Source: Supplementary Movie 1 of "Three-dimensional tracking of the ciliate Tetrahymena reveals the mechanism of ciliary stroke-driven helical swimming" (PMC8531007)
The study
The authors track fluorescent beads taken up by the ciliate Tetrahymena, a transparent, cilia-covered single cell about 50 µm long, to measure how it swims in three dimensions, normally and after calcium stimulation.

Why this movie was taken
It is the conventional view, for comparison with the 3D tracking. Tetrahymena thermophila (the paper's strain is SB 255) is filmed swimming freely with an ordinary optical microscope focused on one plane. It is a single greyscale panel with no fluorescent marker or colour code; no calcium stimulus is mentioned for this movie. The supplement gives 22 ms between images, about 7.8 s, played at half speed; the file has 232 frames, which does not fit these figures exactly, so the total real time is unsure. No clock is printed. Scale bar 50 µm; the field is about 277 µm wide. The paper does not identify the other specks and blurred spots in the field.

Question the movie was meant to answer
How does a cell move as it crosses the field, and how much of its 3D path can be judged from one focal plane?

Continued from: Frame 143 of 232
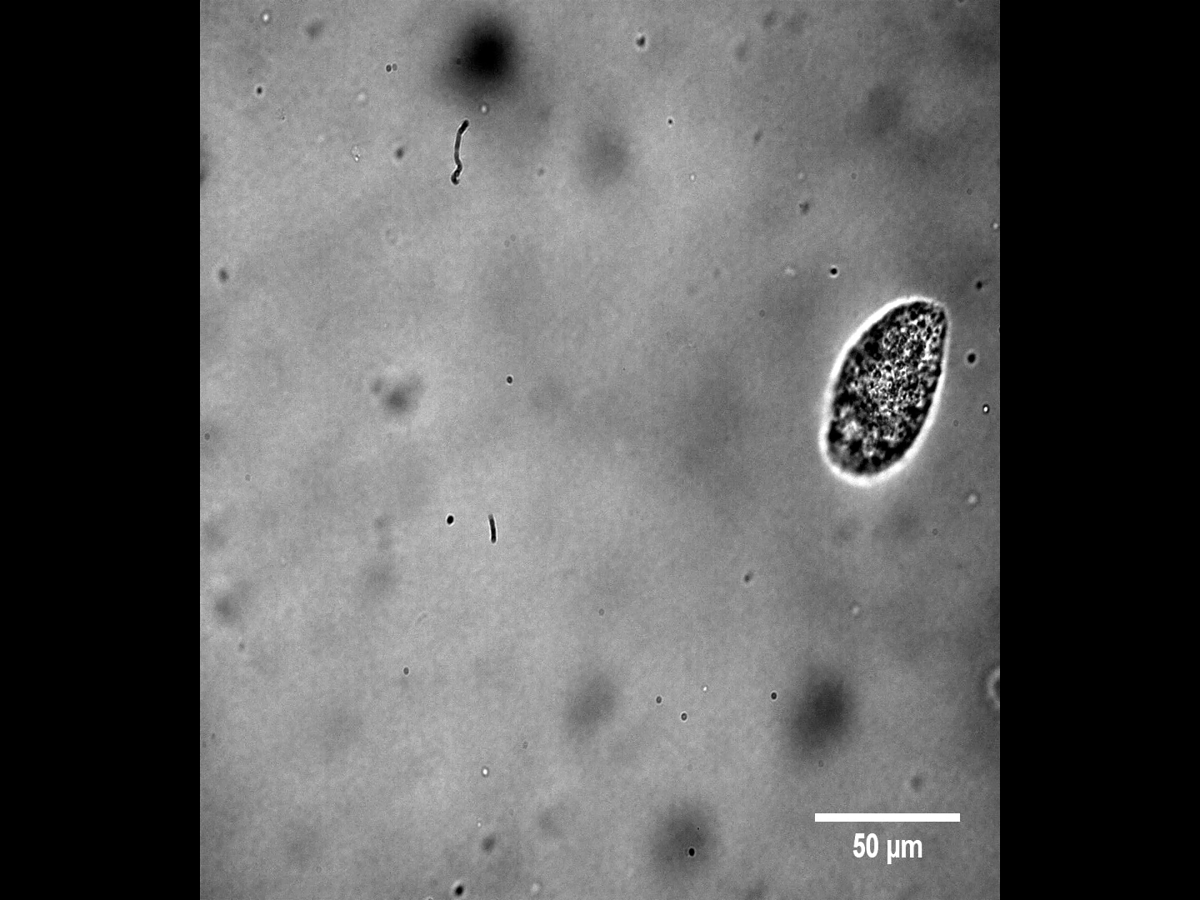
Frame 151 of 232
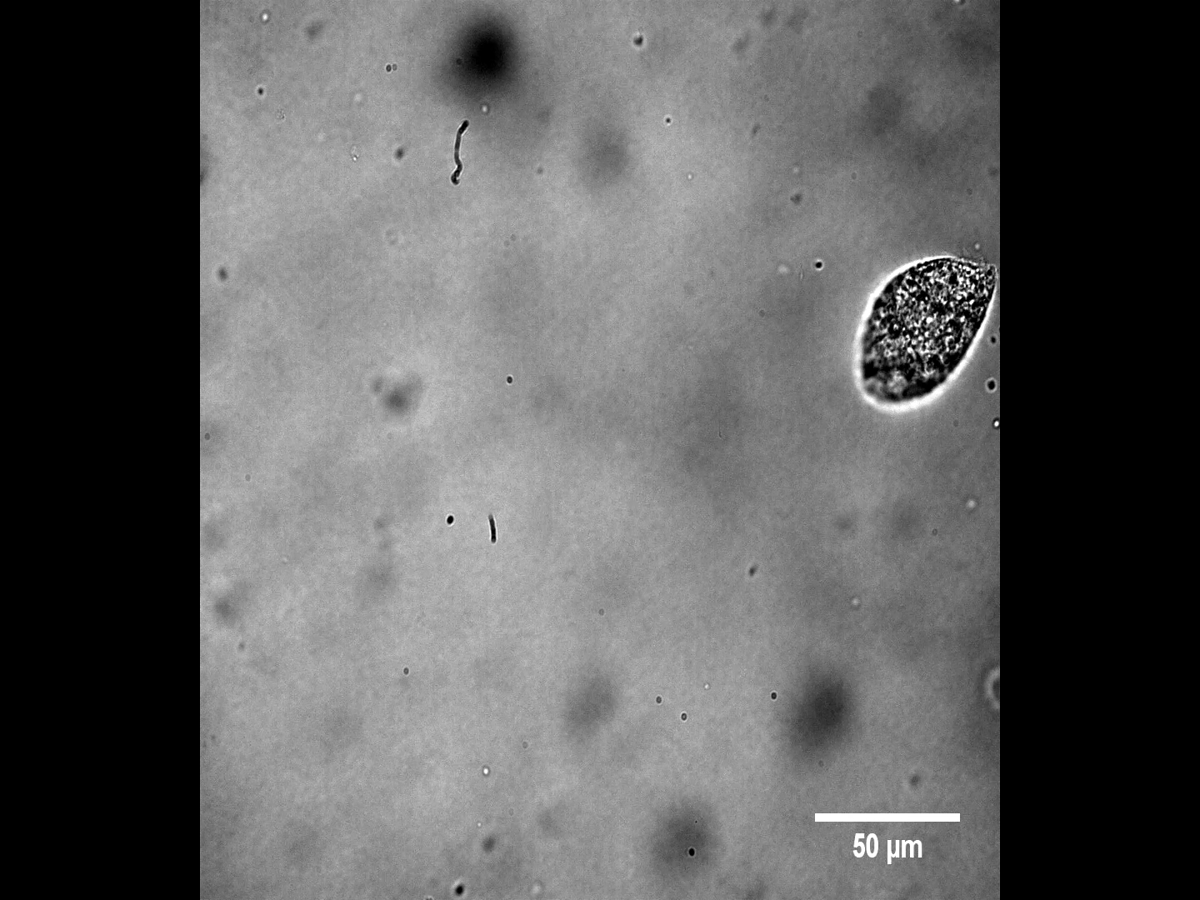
The Tetrahymena cell has passed the extreme of its wobble and swings back: its axis flattens by about 20°, mostly after frame 144, while the path stays steep, so the body again points some 10-15° flatter than it travels. The same order, body first and path after, was seen in the previous backward swing. This second flattening begins about 46 frames, or 1.5 s at the stated timing, after the first and makes helical swimming likelier still. Its midpoint advances about 21 µm, roughly 80 µm/s, so the cilia probably change the heading without losing thrust.

The blunt front draws to a one-sided point, as in the previous backward swing, which rolling would explain. A fringe of probable cilia reappears at the front where the halo thins, so the front is probably returning toward focus while the rear stays out.

Specks on both sides move mainly outward, about 5 µm on one side and 10-14 µm on the side the front swings toward, as if displaced by the body. One behind follows about 2 µm.

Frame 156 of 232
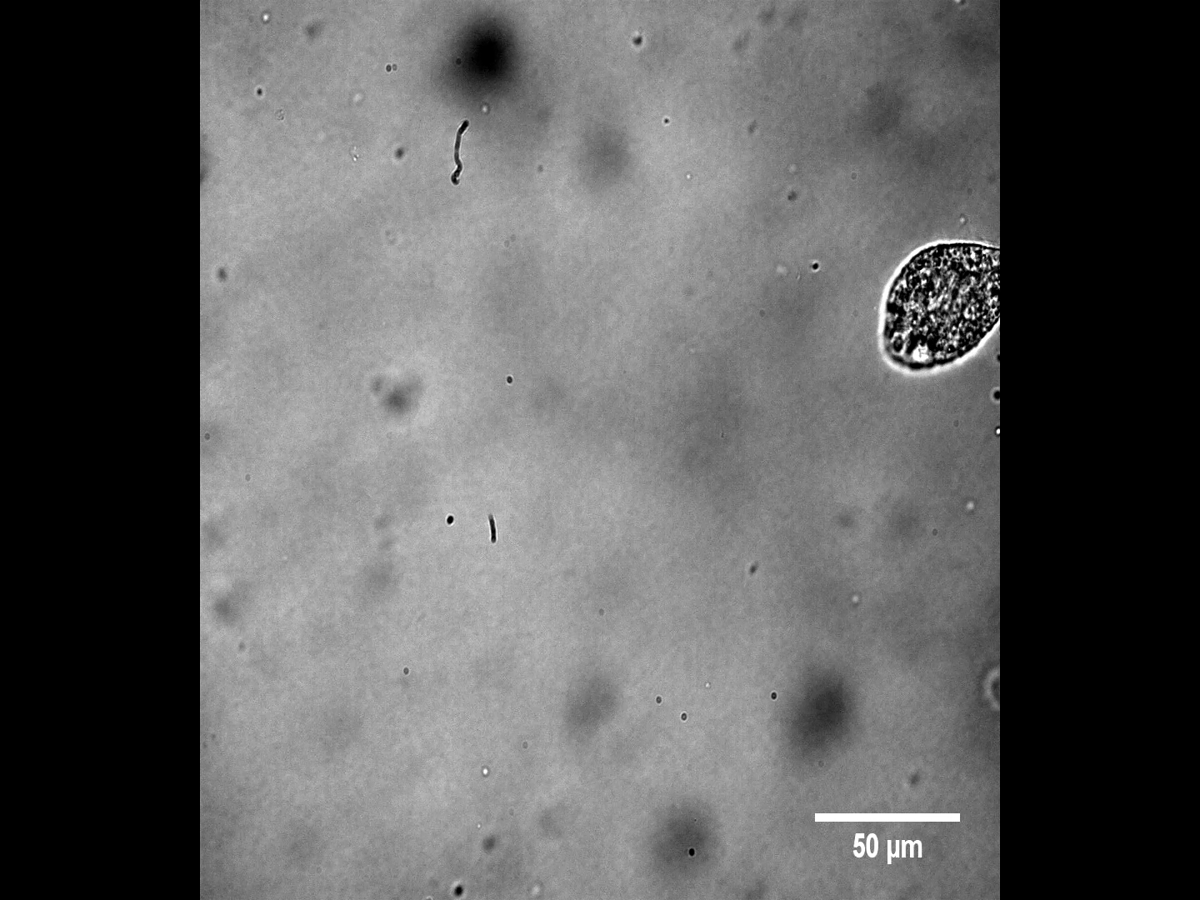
The Tetrahymena cell keeps swimming at an apparently unchanged pace and starts to leave the field front first, its tip gone by about frame 153. The rear advances about 11 µm in five frames, roughly 70 µm/s at the stated timing, though some of that may be the rear swinging. The backward swing of the wobble probably continues, but without the tip the axis cannot be measured reliably.

The rear now seems to return toward focus: its halo thins, granules crisp up, and the pale rounded body near the rear flank turns sharp and bright by frames 153-156. It stays in place within the cell, so focus, perhaps with rolling, explains this better than a vacuole filling in about 0.1 s. The rear follows the front back, as it followed it out, which suits an up-and-down path in depth.

A speck beside the front moves about 8 µm outward and rearward, and those off the opposite flank about 3 µm, as displaced water would carry them. One behind drifts only about 1 µm, so no wake shows there.

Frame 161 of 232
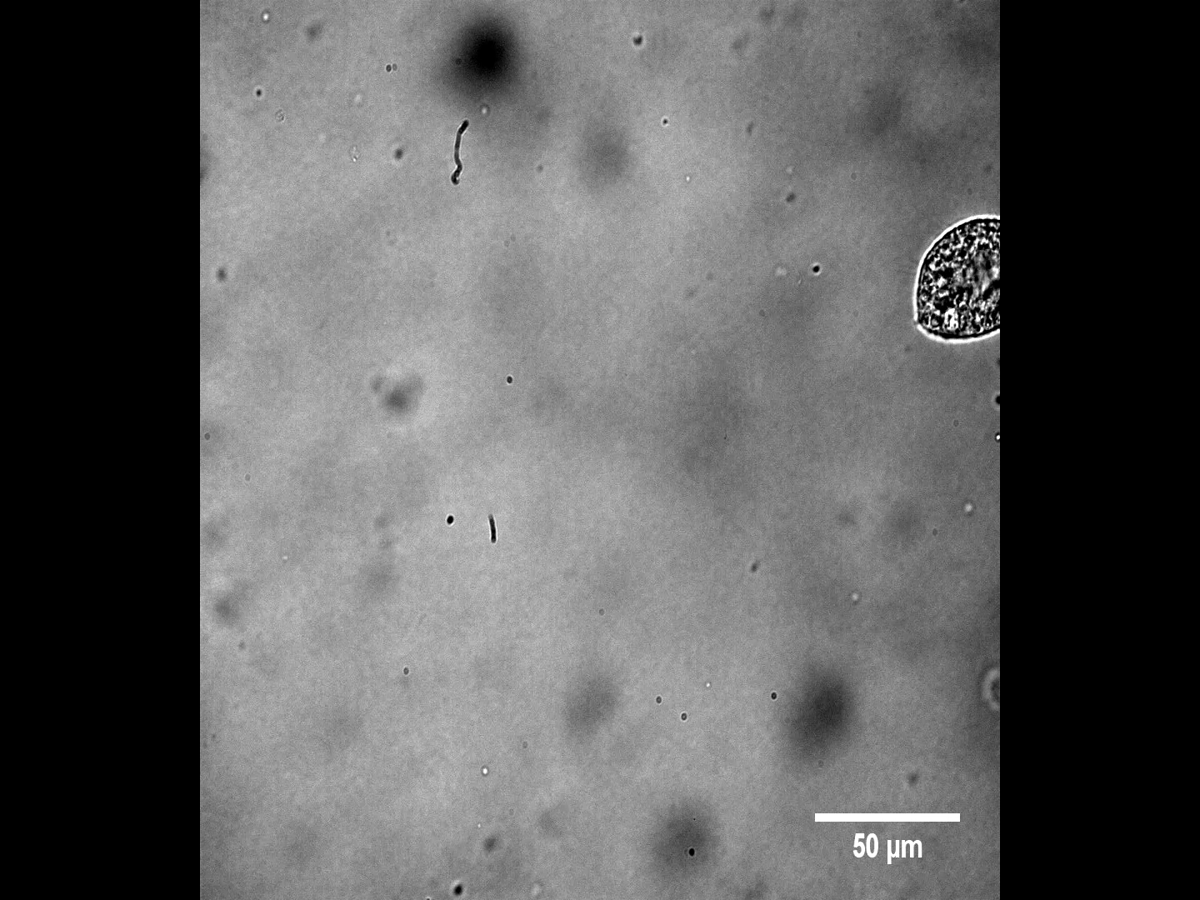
The Tetrahymena cell keeps driving itself out of the field and now draws a speck along behind it. A dark speck comes free of the rear edge and follows about 10 µm in five frames, while the rear itself advances about 14 µm, roughly 80 µm/s at the stated timing. Water dragged behind the moving body is the likely cause, since fixed marks nearby stay put, and ciliary thrust probably continues unchanged. With over half the body hidden, neither the axis nor the next phase of the wobble can be followed.

The halo around the rear narrows further and fine hair-like projections, probably cilia, appear along the upper rear flank, so the rear is still returning toward focus. Meanwhile the rounded rear develops a distinct corner, and a pale, streaked area emerges near the middle of the cell, forward of the bright rear body. Rolling that shows another side of the cell fits best, but a shift in focus could reveal deeper structures, and the area cannot be identified. The bright body changes shape but stays near the rear, again arguing for a changing view rather than a vacuole cycle.

Two specks off the lower flank move about 2 µm rearward, consistent with displaced water, while a dot farther behind hardly moves.

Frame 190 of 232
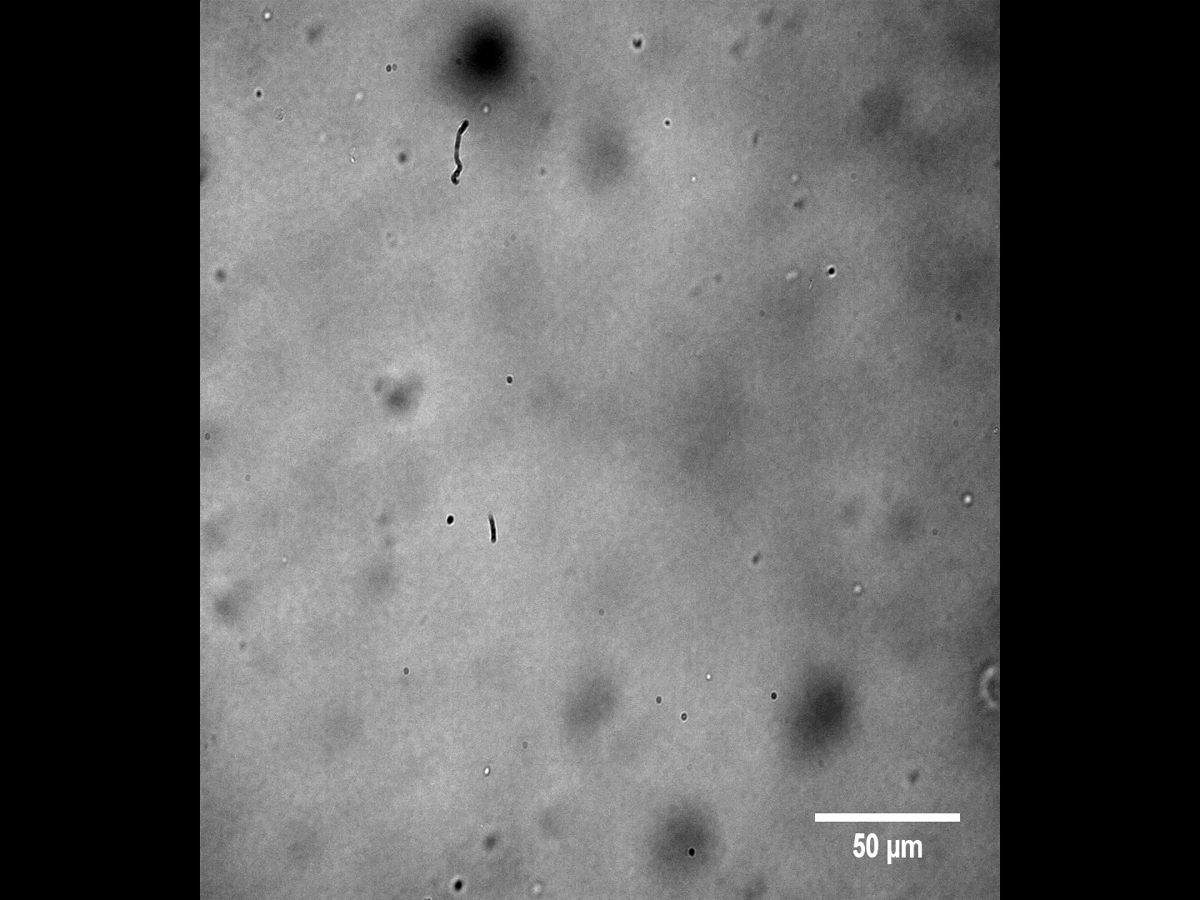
The Tetrahymena cell drives itself out of the field, its rear disappearing between frames 171 and 175. To the last glimpse the rear moves at about 80 µm/s in projection at the stated timing and keeps a crisp edge, so the cell exits without visible pausing or reversing and with its rear near focus. A tiny dark dot rides on the corner of the rear throughout. By frame 166 the bright rear body is no longer distinct and another pale area faces the viewer, again fitting rolling.

The water still responds. The dark speck trailing the rear follows about 20 µm toward the exit, more than half of it before the cell is gone, and slows steadily by frames 185-190. The dot farther behind, which had hardly moved, follows about 5 µm, and other nearby specks converge 3-4 µm toward the cell's track, while fixed dots stay put. This strengthens the wake interpretation: flow at this scale has almost no inertia, so the slowing probably reflects a swimmer growing more distant rather than water coasting. Background drift may contribute, and the cell's later path cannot be known.

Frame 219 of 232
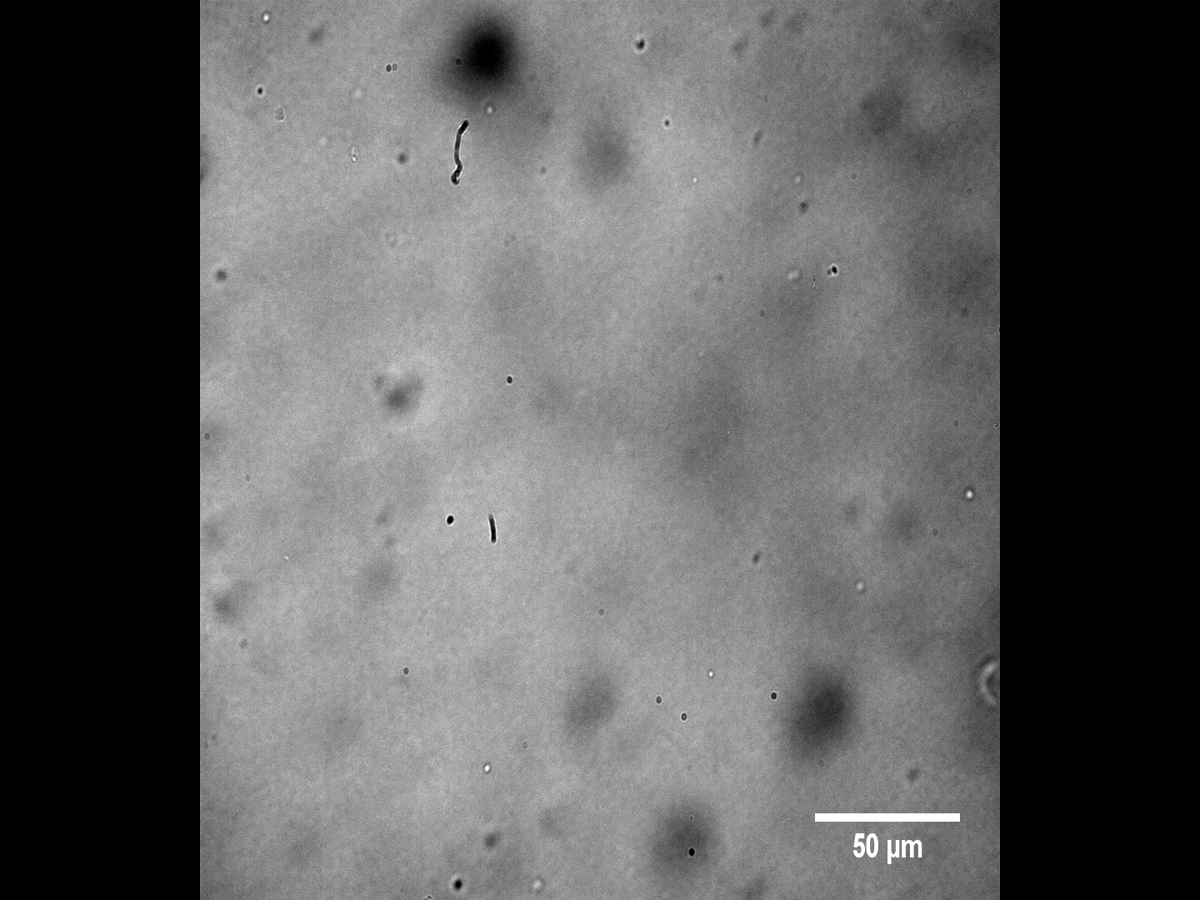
With no Tetrahymena in the field, the water has almost settled back to its state before the cell arrived. Over about 1 s at the stated timing, most free specks shift only about 1 µm, including the dot that had followed the cell by about 5 µm over the previous interval of the same length. The speck that had trailed the rear by about 20 µm now moves only 2-3 µm and slows further. Because viscosity stops flow almost as soon as its driving force is removed, this quieting supports the view that the swimmer's cilia and moving body caused most of the faster motion.

The remaining shifts are small enough for Brownian motion, but specks near the exit share a component toward the side where the cell left, weaker than in the previous interval. That suggests weak background drift or a faint influence of the distant swimmer, and the movie cannot separate them. The filaments, several dots and broad blurs stay fixed, so they again give no sign of being swimming cells.

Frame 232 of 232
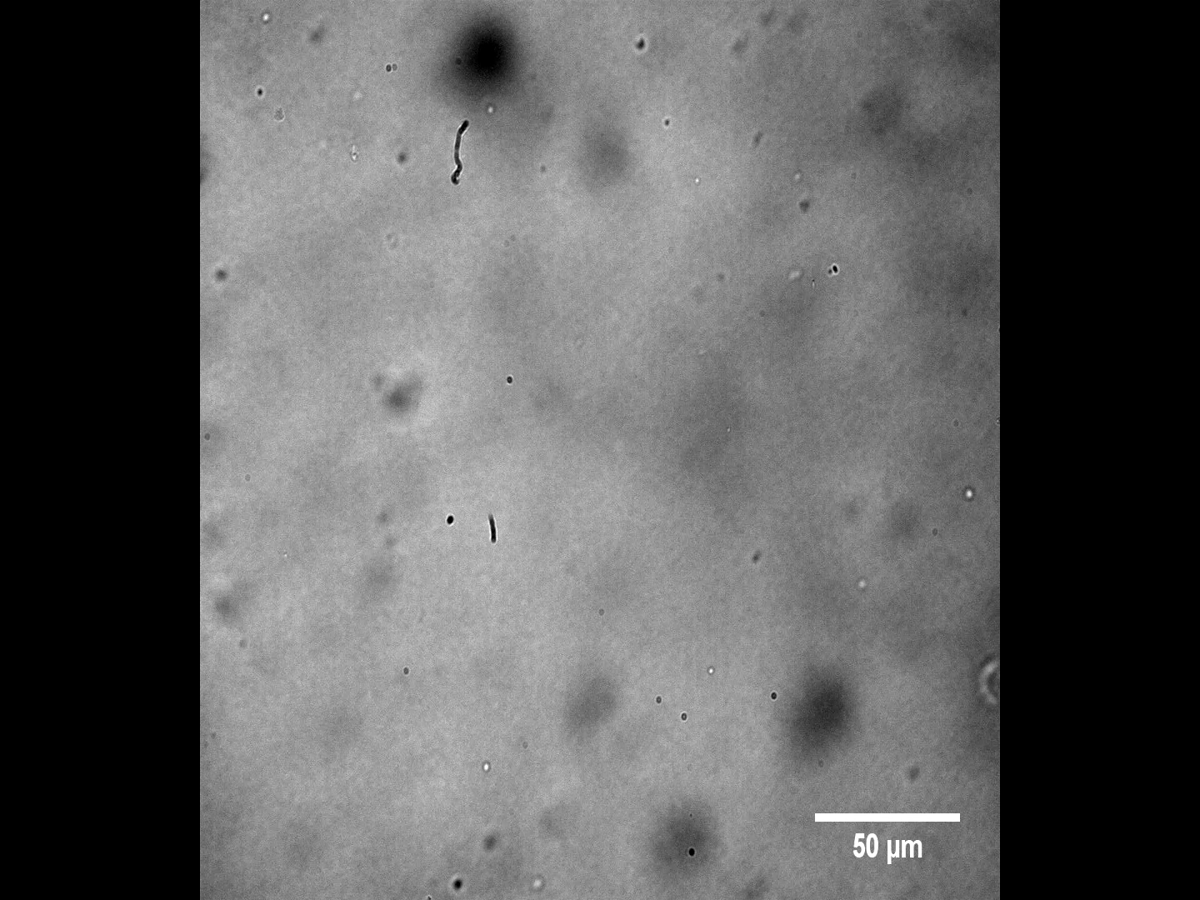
No Tetrahymena returns, and the water stays as quiet as before the cell came: over about 0.4 s at the stated timing, most free specks shift by under 1 µm, in mixed directions, as Brownian motion or weak drift would move them. The filaments and broad blurs remain fixed.

Across the movie, the single cell's cilia drove it forward without visible reversal at roughly 65-80 µm/s in projection. Its axis swung through about 35° with a cycle of some 46-48 frames, about 1.5 s, and its path wove about 6 µm to either side of a straight line, advancing some 110 µm per cycle. If the quoted 7.8 s describes half-speed playback, the speeds double and the cycle halves, but the distances stand. A streaked area crossing the front from flank to flank shows the body rolling, so a helical path is the likeliest reading. One plane shows that the cell left and re-approached focus, but not the helix's handedness, its depth or the true speed, and little more than one cycle was followed in one cell.

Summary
Tetrahymena swims by beating rows of cilia. In other work, an oblique power stroke makes the cell roll and follow a helix; viscosity prevents coasting, so sustained motion requires continued thrust. Times here assume the stated 22 ms between recorded images and 7.8 s in all, about 33 ms per file frame; if 7.8 s describes half-speed playback, times halve and speeds double.

One cell entered by frame 46-47 (about 1.5 s), narrow end first, and left by frame 175 (about 5.7 s), without visible reversal, at a steady 65-80 µm/s in projection. This is slow for a species reported at about 400 µm/s in free space (PMC12517402). Its axis steepened until about frame 92 (3.0 s), flattened until frame 118 (3.9 s), steepened to frame 138 (4.5 s) and then flattened again. The path wove in step, a few frames behind, about 6 µm to either side of a straight line. A streaked area crossing the front from one flank to the other shows the body rolling. Changing rim and halo suggest movement through focus. Nearby free specks moved outward, rearward or into the wake, one trailing the departing cell by some 30 µm in all, then nearly settled, consistent with flow driven by cilia and body.

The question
The movie answers partly. Frames 49-175 clearly show forward swimming in projection, and frames 69-151 show the axis swinging through about 35°, leading or lagging the path by about 10°. Between frames 91 and 110 the streaked area passes from flank to flank, direct evidence of about half a roll. Depth is only hinted at: a thick dark rim and blurred interior until about frame 80 give way to sharp granules, a thin edge near frame 128 and a bright halo by frame 136, and the rear sharpens by frame 156. Without knowing whether the near or far face is in focus, or on which side of focus the cell lies, one plane cannot give depth, true speed or handedness, although work with 3D tracking reports a right-handed helix (PMC12517402). Little more than one cycle of one cell was seen, so the helix is likely, not proven.

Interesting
1. The front's hollowed profile recurs on one flank at frames 65 and 113, and a straight or hollowed profile on the other at about 88 and 135. These intervals of about 47 frames match the axis cycle of 46-48. One roll therefore probably accompanies each wobble, as expected if the cilia push off-axis. Confidence is moderate to good. Tracking several internal beads in 3D, with the oral side labelled, would measure roll and path together.

2. A pale rounded body appears near the rear around frames 115-122, 141 and 153-156, and first slides from the flank toward the midline. It could be one vacuole brought into view by rolling or focus; contractile vacuole filling seems less likely at this speed. Confidence in its identity is low. Fast volumetric imaging with food vacuoles or the contractile vacuole labelled would distinguish these.

3. Free specks move rearward beside the cell, follow behind it and sometimes move forward or outward ahead. Passing swimmers could thereby stir bacteria or bring food near the mouth. Confidence is moderate for flow, low for feeding. Tracer velocimetry in 3D, comparing swimming with immobilised cilia, and counting particle uptake would test both.

